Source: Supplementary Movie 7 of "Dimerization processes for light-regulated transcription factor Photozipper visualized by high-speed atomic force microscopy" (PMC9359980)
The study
The authors image single molecules of purified Photozipper (PZ), a shortened and modified form of aureochrome-1 from the alga Vaucheria frigida, in buffer. PZ has a blue-light-sensing LOV domain and a DNA-binding bZIP domain joined by a linker. They ask how light affects its structure, its movement and whether molecules are single or paired.

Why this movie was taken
It follows wild-type PZ on a mica surface while conditions are switched from dark to continuous blue light (450 nm). There is no fluorescent marker: the colour scale shows height, brighter being taller (full scale about 3.5 nm in the matching figure; protein 38 nM). Single panel, 150 × 150 nm, 200 × 200 pixels (0.75 nm per pixel), scanned at 0.5 s per frame. Labels give the light condition and playback speed (×5, ×15); the clock counts seconds after blue light was switched on. No scale bar is visible in the frames supplied.

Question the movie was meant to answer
Do the number, size, brightness or movement of the molecules change after blue light is switched on, and if so, how and over what time?

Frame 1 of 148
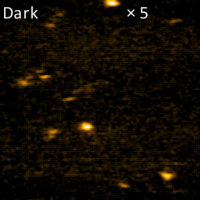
Photozipper is a light-switched transcription factor, here seen as purified single molecules resting on mica with no DNA mentioned. Its LOV domain holds a flavin, and blue light bonds the flavin covalently to a nearby cysteine. In related aureochromes, the LOV domain holds the bZIP in the dark; light makes it let go, and LOV domains then pair through an exposed surface, which strengthens DNA binding (PMC4721966, PMC8184817). In solution this changes Photozipper's effective radius only from about 2.9 to 3.75 nm (PMC8184817), so a dimer may look like a somewhat taller, larger compact particle, not two well-separated ones. The experiment asks whether that switch can be seen molecule by molecule, in size, height, number or motion.

In the dark, the protein is sparsely adsorbed: roughly ten particles are scattered over the mica, leaving most of it bare. Three stand tall and compact, roughly 10 nm across, probably folded globular cores held fairly firmly. The others are lower, and several appear as thin streaks only a few scan lines deep, as expected if weakly held molecules shift or detach while the tip passes. Monomers should dominate at 38 nM in the dark, but height alone cannot exclude that the tallest are dimers or small aggregates. One frame also cannot establish movement, so this is the baseline for comparison.

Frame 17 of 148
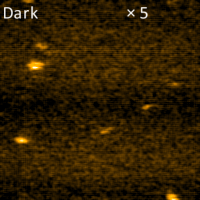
Still in the dark, Photozipper is mobile on the mica rather than fixed in place. Over about 8 s (if each frame is one scan), one tall molecule lingers near its site and then steps about 10 nm away. Another wanders tens of nanometres, and the tall central one, steady at first, has gone by the end. Low, streaky molecules turn up in new places almost every scan, so many probably bind weakly, slide or exchange with solution. My earlier "held fairly firmly" therefore applies to the tall ones only for seconds.

Individual molecules also look alternately compact and tall or lower and ragged, which could reflect tumbling, flexing around the linker or movement during the scan. Close neighbours appear briefly, including a low lobe beside the tall central particle, but no lasting pair forms. Numbers fluctuate without a clear trend. Any light effect must exceed this dark variability, and the raised background now makes apparent height less reliable.

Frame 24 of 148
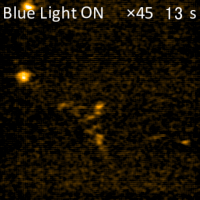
Blue light is now on, but in the first 13 s Photozipper shows no clear switch to larger or paired particles. In LOV proteins generally, the flavin-cysteine bond forms within microseconds to milliseconds, so lit molecules are probably already activated. At 38 nM, meeting a partner could be the slower step.

One tall molecule stays near its dark site through 9 s, then, if it is the same one, sits about 12 nm away. Another is gone by 4 s, much as tall molecules were lost in the dark. Two-lobed particles appear at 4 and 9 s, as expected for either brief pairing or one molecule moving between scan lines. At 13 s a low, broken tangle spans about 40 nm, too wide for one compact molecule: probably several mobile or partly extended molecules. It is larger than the ragged forms seen in the dark, but appears only once.

Displayed scans are now 4 to 5 s apart, so larger jumps do not show faster motion.

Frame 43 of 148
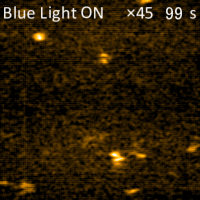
Photozipper keeps exchanging and moving under blue light, with no lasting shift toward taller molecules by 99 s: scans average three to four tall particles, as in the dark. Slow photochemistry is an unlikely reason, because in aureochrome 1 the flavin triplet decays toward the bonded state in about 1.4 µs and that state lasts about 22 min (PMC4110000). More likely, partners meet slowly at 38 nM, pairs are short-lived on mica, or they look too like monomers.

The tangle seen at 13 s has gone by 18 s, leaving separate compact particles in that region, which favours several mobile molecules over a stable complex. An especially tall particle, about 10 by 13 nm, appears at 40 s, and two bulky ones at 54 s. The lower of these stays within about 2 nm from 49 to 62 s, if it is the same one, so some contacts survive for more than ten seconds. At 76 s two tall particles touch, about 10 nm apart on shared scan lines, and at 94 s two lie about 13 nm apart: candidate encounters, though scans 4 to 5 s apart cannot show that they are the same pair. At 99 s a tall two-lobed particle lies about 20 nm from a smaller one, perhaps an extended domain, a neighbour or a molecule sliding during the scan.

Numbers still fluctuate, around five to twelve per scan, without a clear trend.

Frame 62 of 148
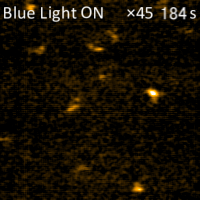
Photozipper still exchanges between mica and solution under steady blue light, and tall, compact particles remain about as common as in the dark: most scans to 184 s hold two to six, averaging about four. Two especially tall ones at 157 s could be light-formed dimers, yet by 184 s only one very tall particle remains among mostly low, ragged molecules. No lasting shift to pairs is established.

One lower site stays occupied from 99 s to 130 s with shifts mostly under 10 nm, so a molecule or complex can adhere for about half a minute. At 130 s the particle there is unusually tall, with two peaks about 4 to 5 nm apart; at 135 s two tall particles sit about 12 nm apart beside that site. This fits a pair separating, but rocking in one scan and a new arrival in the next would look similar. A second tall particle can be followed from 171 to 189 s as it wanders about 10 to 15 nm; at 184 s it carries a low lobe, perhaps a flexible bZIP region or a weakly held neighbour.

Counts rise to about 14 at 125 s, then fall back, which favours fluctuating adsorption over a lasting light response.

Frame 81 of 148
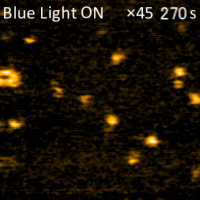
Photozipper now shows more tall, compact particles than in any scan noted so far: about six at 265 s and eight or more at 270 s, against three or four in a typical earlier scan. Yet at 256 s nearly every molecule was low and streaked, one only a few scan lines deep, as if swept away or detaching mid-scan. The jump between 256 and 270 s probably reflects a burst of adsorption or firmer attachment, with lit dimers a possible contributor, since pairing at 38 nM could take minutes. Total counts also reach the top of the earlier range.

A particle with a hollow centre, about 14 nm across and cut off by the field edge, is new at 270 s. It is too large for a typical compact molecule, so it is probably several clustered molecules or an aggregate. Elsewhere two particles sit about 9 nm apart, a candidate pair, though the lower one is broken by movement.

Individual adhesion remains temporary: a tall particle stayed within about 10 nm from 198 to 225 s, if it is the same one. Only a low streak marks the site at 229 s, nothing at 234 s, a tall particle again at 238 s, then nothing at 243 s, so the same spot can probably be refilled. Whether the taller population lasts is the test for a light response.

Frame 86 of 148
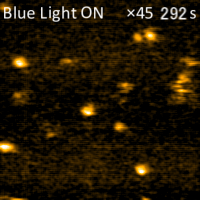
Photozipper's tall, compact particles did not vanish after 270 s: at least six remain in each later scan, clearly above the three to four typical of the dark and of the first four minutes of light. Three now hold within about 3 nm from 283 to 292 s, and the lowest stays within about 8 nm from 274 s, if it is the same one. This suggests firmer attachment, perhaps because some are dimers with more contact with mica, though tall molecules also lingered for seconds in the dark.

The hollow centre had closed by 274 s, favouring a transient cluster over a stable ring. The candidate pair at 270 s was replaced nearby by a bent, extended form, then lost by 279 s.

At 292 s a new small particle lies about 9 nm beside a tall one. The same scan lines cross both, so one molecule jumping between lines is unlikely; two molecules or two domains of a dimer fit better. A streaked group spanning about 35 nm shows that other molecules remain mobile, and total counts are now at or above the top of the earlier range.

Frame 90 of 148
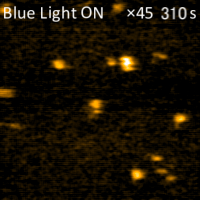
Photozipper's tall particles keep moving on the mica, so the firmer attachment I suggested is temporary for most and no proof of pairing. The central particle stays within about 7 nm until 306 s, then appears about 12 nm away with a low second lobe. The one nearer the left edge barely moves until 301 s, then makes two steps of roughly 14 nm. Neighbouring molecules shift in different directions, which argues against drift and favours molecules breaking and remaking weak contacts with mica. The lower site, by contrast, has been occupied within about 10 nm since 274 s.

The candidate pair from 292 s is gone by 297 s, replaced by several separate and streaked molecules whose identities cannot be traced. One tall particle then holds within about 6 nm to 310 s, where it looks taller, about 12 nm across and two-lobed. It may have gained a partner and become a dimer, but its offset lobes also fit one molecule rocking during the scan.

Six or more tall particles persist to 306 s and about five remain at 310 s. That is uneven but still above the dark level, so the rise seen from about 270 s has so far lasted 40 s; light, slow adsorption or both could cause it.

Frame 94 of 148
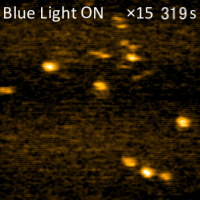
Photozipper now shows two kinds of behaviour side by side: molecules pinned to the mica and molecules that hop or break up. The right-hand particle stays within about 4 nm throughout, and the lower tall one within about 1 nm from 315 to 319 s. The central one, if correctly matched, holds for about a second, jumps about 16 nm by 317 s, then stays put. Such pauses and jumps fit patchy, breakable surface contacts.

The two-lobed particle I suggested had gained a partner is one compact particle by 315 s, so rocking or a very brief encounter is likelier. Near its site two particles lie about 10 nm apart at 317 s, but by 319 s low, streaked forms surround one taller particle.

The lower tall molecule has a tail at 317 s, where a separate particle sits 14 nm away at 319 s. That was probably its earlier neighbour moving closer, though an extended domain is possible. About seven tall particles at 315 to 316 s become five or six, with no lasting pairing.

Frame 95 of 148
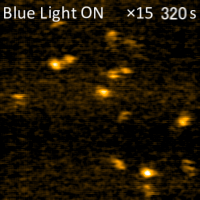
Photozipper shows a clear side-by-side encounter: the tall molecule on the left now has a lower partner about 11 nm away, joined by a faint low bridge. The same scan lines cross both lobes, so two molecules fit better than one hopping mid-scan. In companion recordings from this study, though, a dimer is mostly one compact, taller particle, with any twin peaks only about 5 nm apart. An 11 nm spacing therefore fits two molecules touching, or a loosely tethered pair, better than a closed dimer. The partner was absent about a second ago, so it either slid in or bound from solution.

Elsewhere contacts loosen. The tall upper-right molecule has gone, with low, broken lobes about 11 nm from its site. The lower tall molecule stays within 1 nm while the neighbour on its right is lost and a ragged one appears about 13 nm below it, which argues against a stable complex there. The right-hand molecule stays pinned, whereas the central one shifts about 6 nm. Only about four particles are very tall in this scan, a dip from the five to seven of the preceding scans, while several others are of middling height.

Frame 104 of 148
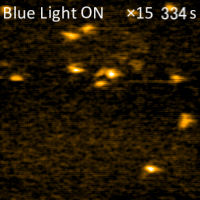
Photozipper molecules keep meeting and parting within seconds. The tall left-hand molecule's partner has left its side by 322 s, with only a low particle or streak nearby, so last scan's encounter lasted about a second. The lower tall molecule offers a longer one: a smaller neighbour lies about 16 nm away at 323 s, touches at about 10 nm at 325 to 326 s, sits 16 to 18 nm off from 329 s and is absent at 334 s. If it is one molecule throughout, a loose encounter on mica fits better than a tight dimer, though flexibly linked domains could also separate this way.

The central molecule looks tallest and double-peaked at 325 s, then single and about 9 nm away a second later: brief dimer or mid-scan rocking. It settles at a new site from 329 s, and by 334 s two low lobes lie 8 to 11 nm from it. The long-pinned right-hand molecule turns lower and ragged from 332 s, probably loosening or rearranging. A new pair near the top, about 12 to 14 nm apart, spans two scans. These side-by-side pairs are not becoming more lasting, while tall single particles stay at about six to nine per scan.

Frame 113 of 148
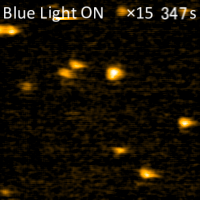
Photozipper again splits into anchored and exchanging molecules, and several anchored ones now hold for the whole 13 s. The central molecule stays within about 3 nm. Its two low neighbours are gone by 335 s, and by 337 s it is broad and among the tallest present. It is narrower around 341 to 346 s, when a lobe appears about 9 nm away, then round and broad again at 347 s. It may be a dimer, or repeatedly touched by a partner, but rocking or reorientation in place would give the same swings.

The right-hand molecule breaks up further at 335 s, then is compact at the same site by 337 s and stays so. My suggestion of loosening is therefore less likely than flexing, or quick replacement at a sticky site. The lower tall molecule shifts only about 5 nm.

The pair near the top is single by 335 s. At 347 s two molecules lie about 10 nm apart left of the central one, though mostly on successive scan lines, so one hopping molecule is possible. Total counts are ten to thirteen, and tall particles, five to eight per scan, remain commoner than in the dark.

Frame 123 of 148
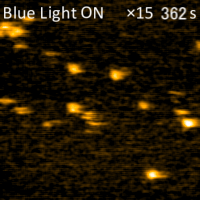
Photozipper now has four molecules pinned to the mica while others exchange around them. If correctly matched, the central, right-hand and left-of-centre ones each hold within about 4 to 5 nm for 15 s, and the lower one shifts about 5 nm. The right-hand site has been occupied for about 50 s and the lower one, within about 10 nm, for nearly 90 s. This points to strong contacts or sticky patches, and since few molecules held for even 5 s in the dark, to a real slowing of part of the population.

The central molecule stays tall and broad to about 355 s, then is lower and narrower at 361 to 362 s, so any partner stayed longer than a brief touch; reorientation is equally possible. The candidate pair beside it has lost one member by 349 s.

At 361 to 362 s particles rise to about fifteen, up from roughly ten, with many additions low and streaked. This suggests a burst of weak adsorption, though molecules sliding mid-scan could be counted twice. A cluster at the upper left edge, where molecules have sat since about 346 s, now has peaks about 10 nm apart, and a low 9 nm neighbour lies beside the right-hand molecule. About nine particles are tall, counting the cluster, against five to seven before.

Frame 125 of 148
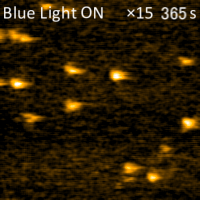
Photozipper's anchored molecules stay put while the weakly held population turns over within about 3 s. If correctly matched, the central, right-hand, lower and two left-of-centre molecules each remain within about 3 nm. Most of the streaked forms seen at 362 s have gone, yet a dozen or more particles remain and eight or more are tall, above the five to seven of the preceding minute. Part of the new arrivals therefore probably stayed and became firmly held, rather than all leaving after a burst.

The right-hand molecule's neighbour is replaced by broken streaks about 20 nm away at 364 s, then by bare mica. The upper-left cluster lasts through all three scans but becomes lower and drawn out, so it is probably several loosely associated molecules.

On the left, a broad, low particle at 364 s is followed a second later by a tall, compact one about 13 nm away: one molecule reorienting, or a replacement. Below it, a compact molecule becomes forked, perhaps showing separated domains or movement mid-scan. A newcomer lies about 18 nm from the lower molecule, too far to call a pair. Height alone cannot say whether the extra tall particles are dimers.

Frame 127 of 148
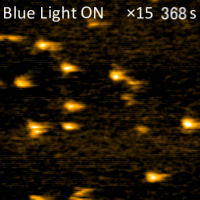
Photozipper's anchored molecules hold while loosely associated ones separate. The central, right-hand, lower and lower left-of-centre molecules each stay within about 2 to 3 nm. The upper-left cluster splits by 367 s into a compact particle and a streak at the edge, supporting my reading of loosely associated molecules. By 368 s the compact particle has moved about 7 nm and gained a low shoulder.

The forked molecule is single and compact about 8 nm away at 367 s, then double-peaked with peaks only 4 nm apart. Reorientation or mid-scan rocking fits, but the two LOV domains of a dimer can also lie that close, so pairing is not excluded. The left-hand molecule loses height with little movement, perhaps by tilting or losing a partner. At 368 s the central molecule gains a low tail reaching about 14 nm: an extended domain or a weakly held neighbour.

The lower molecule's neighbour is gone by 367 s. Eight or more particles look tall in every scan since 364 s, matching 270 s, so this is more than a single high count, though still not proof of dimers.

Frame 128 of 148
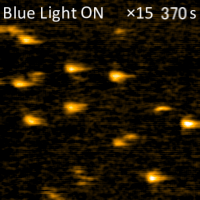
Photozipper's weakly held molecules reshuffle within about 2 s while the anchored ones stay put, and the tall population persists: eight or more particles are still tall at 370 s. The central, right-hand, lower and one left-of-centre molecule each hold within about 1 to 2 nm, the right-hand and lower ones tallest. The central molecule loses its low tail and some height without moving, which fits a departing neighbour or a retracted domain.

The double-peaked molecule is again single, about 7 nm away, which fits rocking or reorientation. The tall molecule to its right has gone, probably detached or moved. The upper-left compact particle, if the same one, shifts about 13 nm and touches the edge streak, so that cluster can separate and re-form.

New low neighbours lie about 14 nm from the left-hand molecule and 10 nm apart below the central one. Both pairs fall mostly on successive scan lines, so a molecule moving mid-scan is possible, and neither shows dimerisation.

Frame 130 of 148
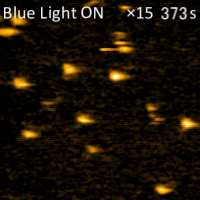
Photozipper's grip on mica now gives way at some sites while others hold. If correctly matched, the central, right-hand and upper left-of-centre molecules stay within about 1 nm. The long-anchored lower one shifts about 2 nm, then slips roughly 10 nm by 373 s. The lower left-of-centre molecule steps about 6 and 8 nm, and the one to its left about 8 and 9 nm. Since their neighbours stay still, this is not drift but probably contacts breaking and re-forming. Both look taller at 371 s, which fits reorientation while loosely held; neither has a visible partner.

Both low candidate pairs from 370 s are gone by 371 s, supporting brief encounters or mid-scan motion. Near the top, stacked streaks and a line about 20 nm long suggest a molecule hopping or being dragged by the tip. The upper-left cluster now shows two compact particles about 11 nm apart, a candidate loose pair. Eight or more particles remain tall, so the raised tall population continues even as individual molecules slip.

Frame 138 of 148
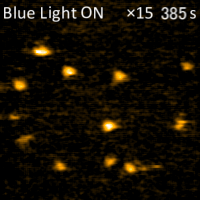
Photozipper's anchored sites now partly fail, while a new candidate pair forms. The left-hand and upper left-of-centre molecules stay put, but the lower one, held for about 90 s, goes on slipping: steps of up to about 19 nm carry it roughly 30 nm away, if correctly matched. The lower left-of-centre molecule, again if correctly matched, hops the other way and settles just below the central one by 377 s, where it then holds within about 3 nm. The central one loses height by 383 s with only a 3 nm shift, and the right-hand one splits into low lobes at 385 s. That could be flexing or replacement, as at 335 s, or the start of release.

At the upper left, low, ragged pieces at 380 s give way to one low, elongated particle at 382 s and one tall, double-peaked particle at 383 s, about 15 by 8 nm, which stays within about 4 nm to 385 s. Mobile molecules may have met and formed a dimer, and the rise in height makes this stronger evidence than the earlier side-by-side encounters. The merging itself was not seen, and one molecule rocking along the scan line could also look elongated. About eight to ten particles are tall.

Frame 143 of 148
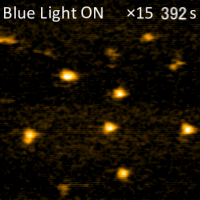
Photozipper's candidate dimer at the upper left does not last: it holds until 386 s and is gone by 388 s, leaving a low fragment and a long streak along its scan lines. It probably detached or was swept off by the tip, so about 3 s of adhesion says little about how tightly the molecules were paired.

Another encounter replaces it. The two lower molecules, 16 nm apart at 385 s, form one elongated particle at 386 s and one compact, tall particle at 388 s, which is lower again at 389 s. They may have paired, though one could simply have left. The survivor then jumps about 11 nm, then 8 nm.

The right-hand molecule becomes compact again by 386 s and later steps about 8 nm, so its splitting was not release. The long-anchored central molecule now wanders: ragged at 386 s, tall again by 388 s and roughly 10 nm from its old site by 392 s. The molecule just below it stays within 2 nm. The left-hand one holds until 391 s, then vanishes, while the lower-left particle grows taller and anchors, perhaps by reorienting or gaining a partner. Seven or more remain tall in each scan, so exchange at single sites leaves the raised tall population in place.

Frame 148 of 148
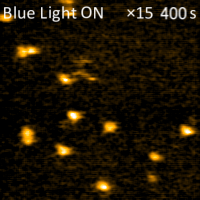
Photozipper ends the movie with more tall and more firmly held molecules than it showed in the dark, though pairing remains unproven. The molecule below the old central site and the right-hand molecule each hold within about 2 nm. The upper left-of-centre one stays within about 3 nm while its height rises and falls, with broken pieces or a thin strand beside it, perhaps a flexing domain or mobile neighbours. The former central molecule, to its right, loses height by 394 s and is gone by 395 s. The lower one breaks into scattered pieces and can no longer be traced, while newcomers become compact and tall left of centre by 400 s.

The lower-left molecule shows peaks about 6 nm apart at 398 and 400 s, stacked across successive scan lines, so rocking or a dimer with two resolved LOV domains fits. A new upper-left particle has lobes about 7 nm apart on shared scan lines, a better candidate pair, but nothing follows it.

After 400 s of light about nine particles per scan are tall, against about four in the dark, and total adsorption has also risen. Nearly half the tall ones are still within 4 nm after 4.5 s, against about one in twenty in the dark. Stickier dimers are a plausible cause, but slow adsorption could contribute.

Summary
Photozipper couples a light-sensing LOV domain to a DNA-binding bZIP domain. In solution, blue light lets two molecules pair (PMC8184817); in a related aureochrome the LOV domain releases the bZIP and LOV domains join (PMC4721966). On mica in the dark about nine molecules adhere, about four of them tall, and most shift or exchange within seconds. For roughly the first four minutes of light the tall number stays the same. Between 256 and 270 s it jumps, and it stays higher: about eight per scan at 270 to 315 s, seven at 315 to 362 s and nearly ten after 364 s. Several sites become long-lived: the lower one (274 to 371 s), the right-hand one (310 to 400 s) and the central one (329 to 382 s), while weakly held neighbours come and go. Side-by-side pairs last about 1 to 3 s, as at 320 s and 383 to 386 s.

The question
The molecules do change after light, but late and unevenly. Total number rises from about nine per scan in the dark to about 14 or 15 at 270 to 315 s and after 364 s, with a dip between. Tall particles rise from about 40% to about 60% of the total. Movement slows: 5% of tall particles in the dark are still within 4 nm after 4.5 s, near chance, against 10 to 20% in the first minutes of light and about half after 315 s. A few anchored sites carry most of this at first, but other molecules slow too after about 347 s. A companion dark recording gives 5% and a companion light recording 58%, which supports a light effect. The photochemistry takes microseconds (PMC4110000), so a delay of minutes suggests slow partner meeting at 38 nM or slow build-up on mica. Dimers are a plausible cause, but this movie has only 10 s of dark and no return to darkness. Same-direction tails, strongest near 350 to 360 s and probably from scanning, make widths weak evidence; the tall count does not follow them.

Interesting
1. Persistent anchoring. The right-hand site stays occupied for about 90 s, within about 10 nm, and the lower one for as long. A dimer with two surfaces touching mica may bind more strongly, or a sticky patch may be refilled. I am confident of the occupancy, not of molecular identity. Labelled molecules, continuous scans and a dark run of equal length could separate these.

2. Shape changes in place. The right-hand molecule becomes ragged by 332 s and compact by 337 s, and splits and recovers at 385 to 386 s. This could be two LOV domains, or LOV and bZIP, separating around the linker. Confidence is low to moderate, since rocking or replacement also fits. Faster scans and linker-shortened or LOV-only protein would test it.

3. What a dimer looks like. In companion recordings two particles fuse into one compact, taller particle that stays together for several seconds. Tall single particles here are therefore better dimer candidates than lobes 10 nm apart. The best event is at the upper left, where ragged pieces at 380 s become one tall, double-peaked particle at 383 s, lost by 388 s. Confidence is low. Long dark and light runs, a dimer-interface mutant, lower tip force and target DNA would test it; a cysteine mutant needs care, because LOV proteins without it can still signal (PMC4682037).

